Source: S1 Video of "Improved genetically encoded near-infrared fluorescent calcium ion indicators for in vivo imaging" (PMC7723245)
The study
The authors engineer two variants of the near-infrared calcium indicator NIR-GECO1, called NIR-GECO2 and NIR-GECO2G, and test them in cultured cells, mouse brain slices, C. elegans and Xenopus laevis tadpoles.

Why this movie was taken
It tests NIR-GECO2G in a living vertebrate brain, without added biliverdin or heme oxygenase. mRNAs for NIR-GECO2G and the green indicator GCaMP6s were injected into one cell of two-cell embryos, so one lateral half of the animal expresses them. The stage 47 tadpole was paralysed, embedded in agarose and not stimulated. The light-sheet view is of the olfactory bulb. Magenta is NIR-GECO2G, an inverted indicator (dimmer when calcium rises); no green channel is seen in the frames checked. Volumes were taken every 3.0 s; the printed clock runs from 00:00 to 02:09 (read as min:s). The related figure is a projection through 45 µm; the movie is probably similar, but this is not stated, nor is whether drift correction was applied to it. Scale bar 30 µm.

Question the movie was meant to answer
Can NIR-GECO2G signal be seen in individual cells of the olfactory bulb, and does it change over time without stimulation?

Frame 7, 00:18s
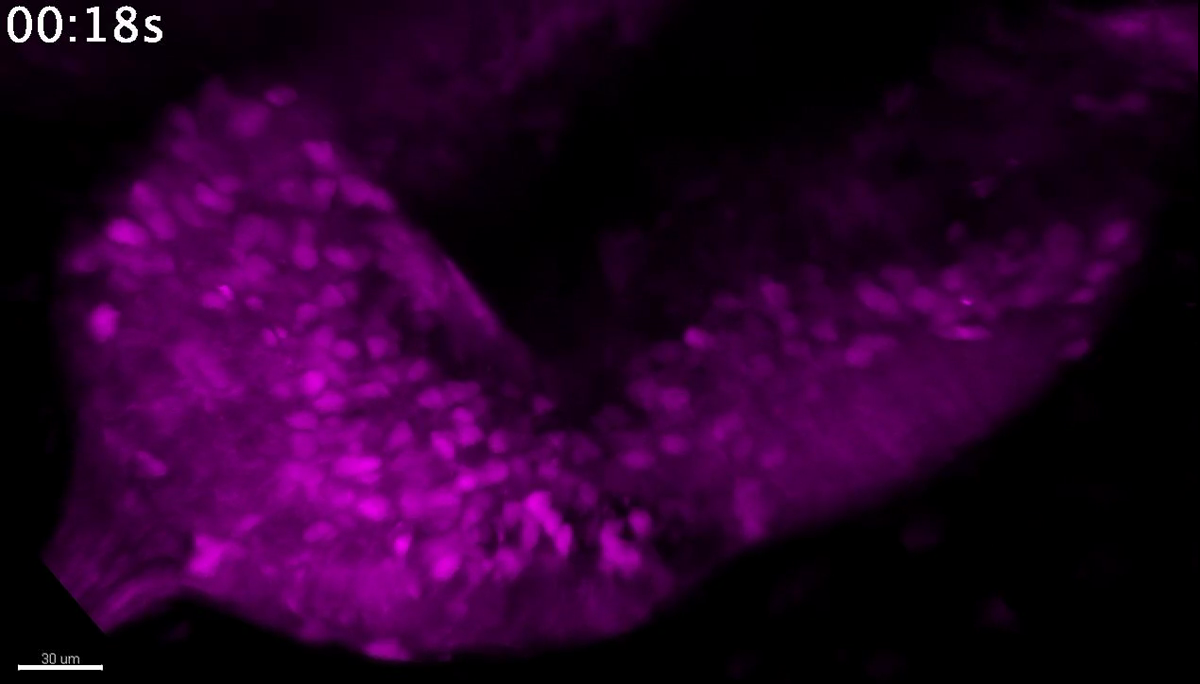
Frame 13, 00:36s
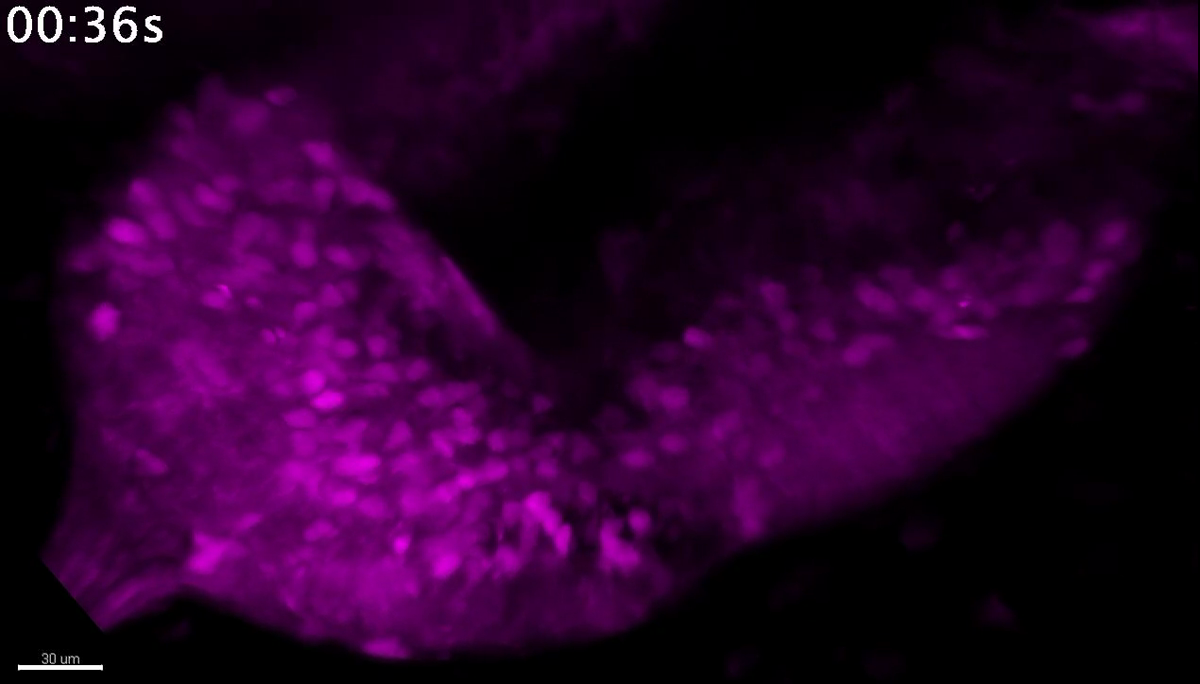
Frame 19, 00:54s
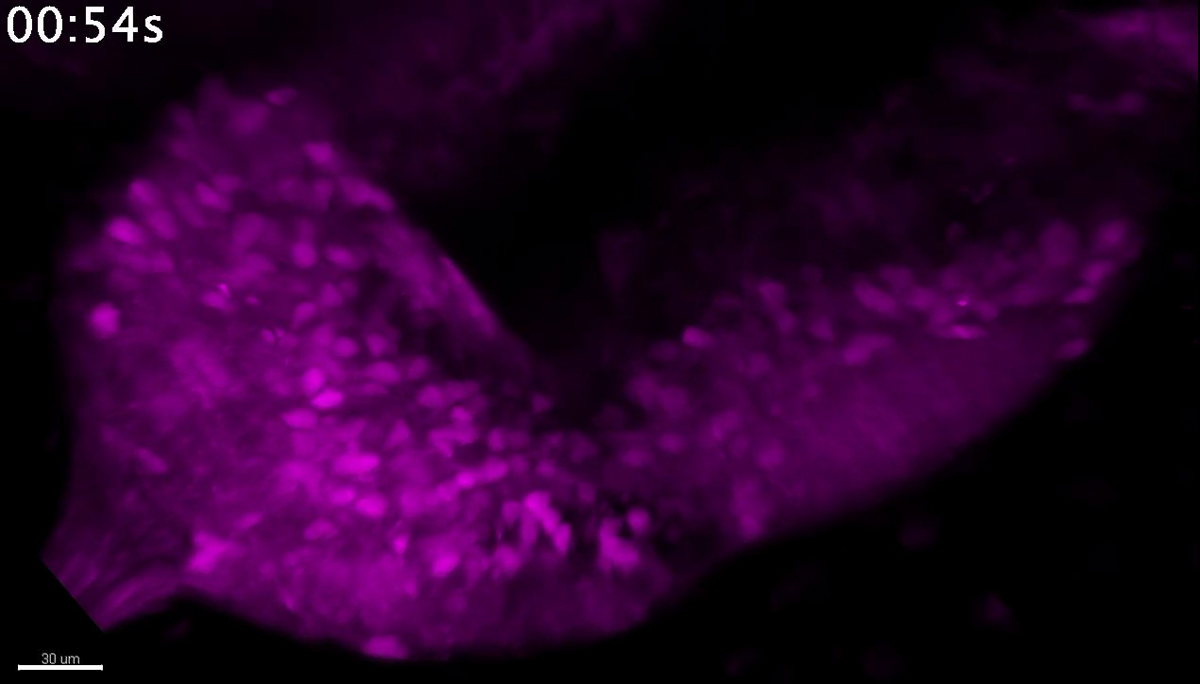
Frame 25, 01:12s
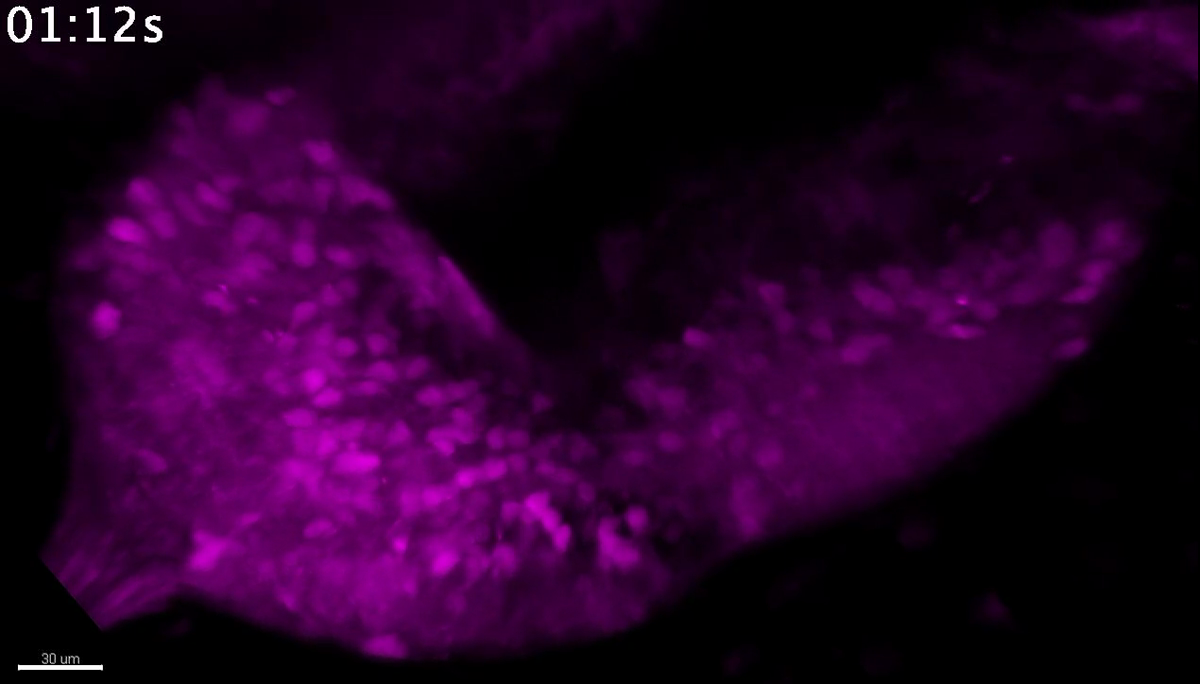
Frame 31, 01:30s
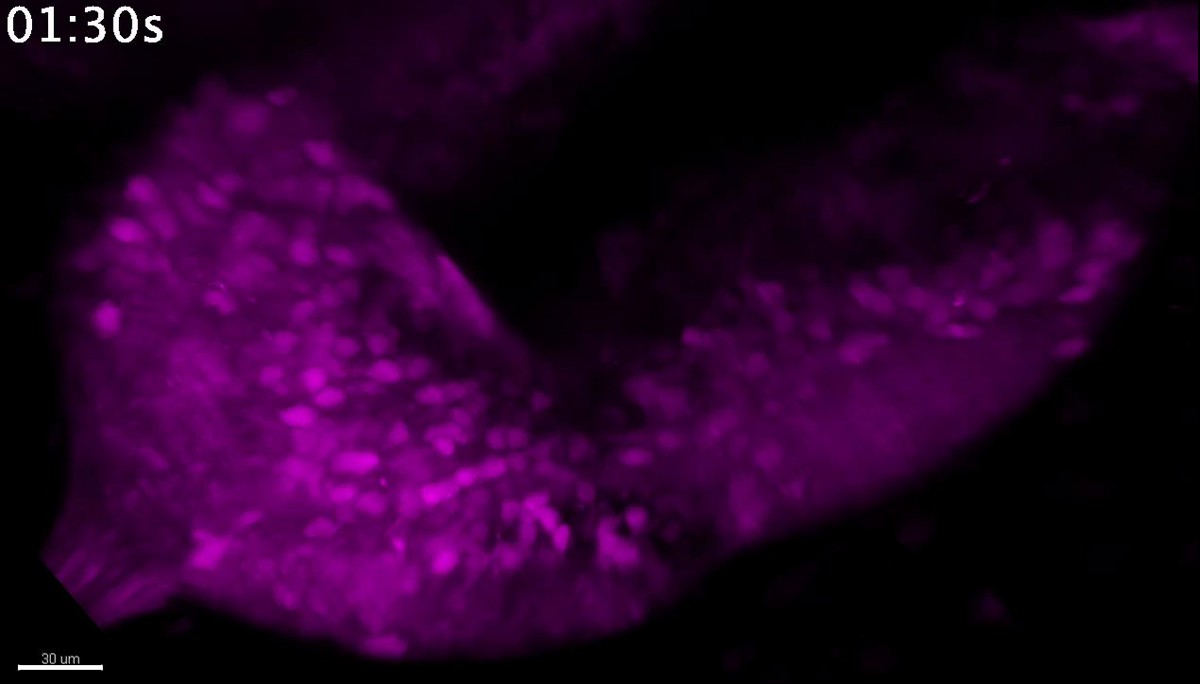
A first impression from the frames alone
One neuron signals by brief brightening, so its calcium may be high most of the time with short falls. Seen: the cell stands out sharply at 00:21, is dim by 00:24, brightens for one time point at 00:39 and again at 00:54, sits dim around 01:12 to 01:24, and is bright again at 01:42 to 01:45 in about the same place. The large oval cell beside it stays steady. Known: NIR-GECO2G is inverted, so brightening means falling calcium. Inference: this cell may fire tonically and pause briefly, so the events would be pauses, not bursts. Tonic firing with brief inhibition, intrinsic pacemaking or store-based calcium cycling could each do this. The first three bright events come 15 to 18 s apart, but there are too few to call a rhythm, and 3 s sampling hides the true shape.

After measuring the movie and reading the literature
Flickering tadpole brain cell fits ordinary calcium bursts
One cell in a resting tadpole's olfactory bulb really does flare up briefly (two of three flares pass every check), but its signal wanders both up and down, and frequent ordinary calcium bursts seen with this inverted sensor could look the same, so a constantly active cell that pauses is not shown.

The test that would decide this, GCaMP6s in the same cell, is not available, nor are z-planes or faster sampling. What follows concerns one cell in one animal.

The first reader saw a cell below a large steady oval cell flare at 00:21, 00:39 and 00:54, fade around 01:12-01:24, and brighten again at 01:42-01:45. The pixels agree. In single steps the cell gains 21, 28 and 34 grey levels into frames 8, 14 and 19, at least ten times the noise of steady neighbours. The changing patch is compact and stays in place. Two flares, at 14 and 19, pass every control. The flare at 8 is weaker: it is lost after an aggressive background regression, and its fall coincides with a small field shift. The trace also correlates 0.49 with nearby background.

"Mostly dim with short flashes" fits only part of the movie. The cell starts bright, has an isolated dip at frame 4 and stays bright through frames 32-36. The 15-18 s spacing does not stand out.

NIR-GECO2G dims when calcium rises, so brightening most likely means falling calcium; this is inferred. A cell with frequent calcium events would keep the sensor dim and let it recover in longer gaps. In cultured neurons recovery takes several seconds, and the authors warn that close events may merge. In simulations with assumed parameters, frequent random bursts came close to this trace in up to 8% of runs, tonic firing with pauses in about 1% or less, and sparse bursts almost never. So often-raised calcium, half of the reader's idea, is plausible; a separate pause mechanism is not needed.

Evidence against my reading: this cell has three one-frame rises to one dip, while the comparison cell in Fig 5c has three of each. Of 106 blobs, three have three or more rises and one has three or more dips, though totals are similar (19 and 15).

Fig 5c is still the nearest result. In another cell, brief near-infrared peaks coexist with ordinary positive GCaMP6s spikes, and the text calls the two indicators opposing. It could not be matched to any site in this movie. That reduced firing can appear as a negative calcium transient is established (PMC6664352).

Verdict: a real, cell-confined signal of a kind the paper already plots. Tonic firing with pauses is possible but unsupported. The GCaMP6s trace should come first, then several volumes per second with cell-attached recording.

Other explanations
1. Tonic firing with brief inhibitory pauses, about 0.12. Needs GCaMP6s dips at the flares, plus cell-attached recording and GABA-receptor block: none can be run. For: 3 rises to 1 dip; often-raised calcium fits better than sparse bursts; a fall in spike rate can give a negative calcium transient (PMC6664352). Against: long bright stretches, an isolated dip, low skew, poorer simulated match. Frequent bursts grade into tonic firing with pauses, so 3 s sampling cannot cleanly separate them.
2. Movement in depth, residual drift or shared brightness change, about 0.10. For: shifts near frames 9 and 34-36, correlation 0.49 with background, peak 8 lost after regression. Against: peaks 14 and 19 survive and have no shift; neighbours steady; patch stays in place. Z-neighbours not available.
3. Projection floor (a dimmer overlapping structure shows through at dim times), about 0.03 alone. For: oblique dim-state residue unlike the rounded bright cell. Against: dim level is not fixed (about 150 at frames 11-18, 119 at frame 28).
4. Pacemaking or store-based cycling, about 0.05. No rhythm found, but 43 points are too few to exclude it. A non-neuronal cell is not testable.

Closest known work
Nearest: PMC7723245 (opened; source). Same: spontaneous up-and-down NIR-GECO2G signal in a tadpole olfactory-bulb cell, with opposite GCaMP6s (Fig 5c). Differs: another cell; pauses not discussed. Left as new: only the trace of this one cell, without a GCaMP6s check.
PMC6664352 (opened; review). Same idea: a fall in spike rate gives a negative calcium transient, easier to see at high baseline firing. Differs: not tadpole, not an inverted sensor.
PMC8270923 (opened). Xenopus laevis larvae: receptor neurons fire spontaneously at several spikes per second; cites correlated spontaneous calcium activity in mitral-cell dendrites. Differs: presynaptic terminals.
PMC11732225 (opened; passages only). NIR-GECO2G in mouse, stimulus-evoked dimming. Differs: population signal.
PMC3578271, PMC10448113 (listing only): imaging of mouse juxtaglomerular cells and of the larval Xenopus bulb; not compared.

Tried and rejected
15-18 s rhythm: not supported. Drift as the cause of peaks 14 and 19: rejected; for the size of peak 8 and its fall, not fully rejected. Saturation: negligible. Same cell as Fig 5c: no match. Uniqueness: ranks second of 106 blobs for frame-to-frame variability, 12 of 106 exceed 5%; site (406,461) has 5 one-frame rises. Simulations rest on assumed sensor and firing parameters and only show plausibility. First script failed on a missing module.

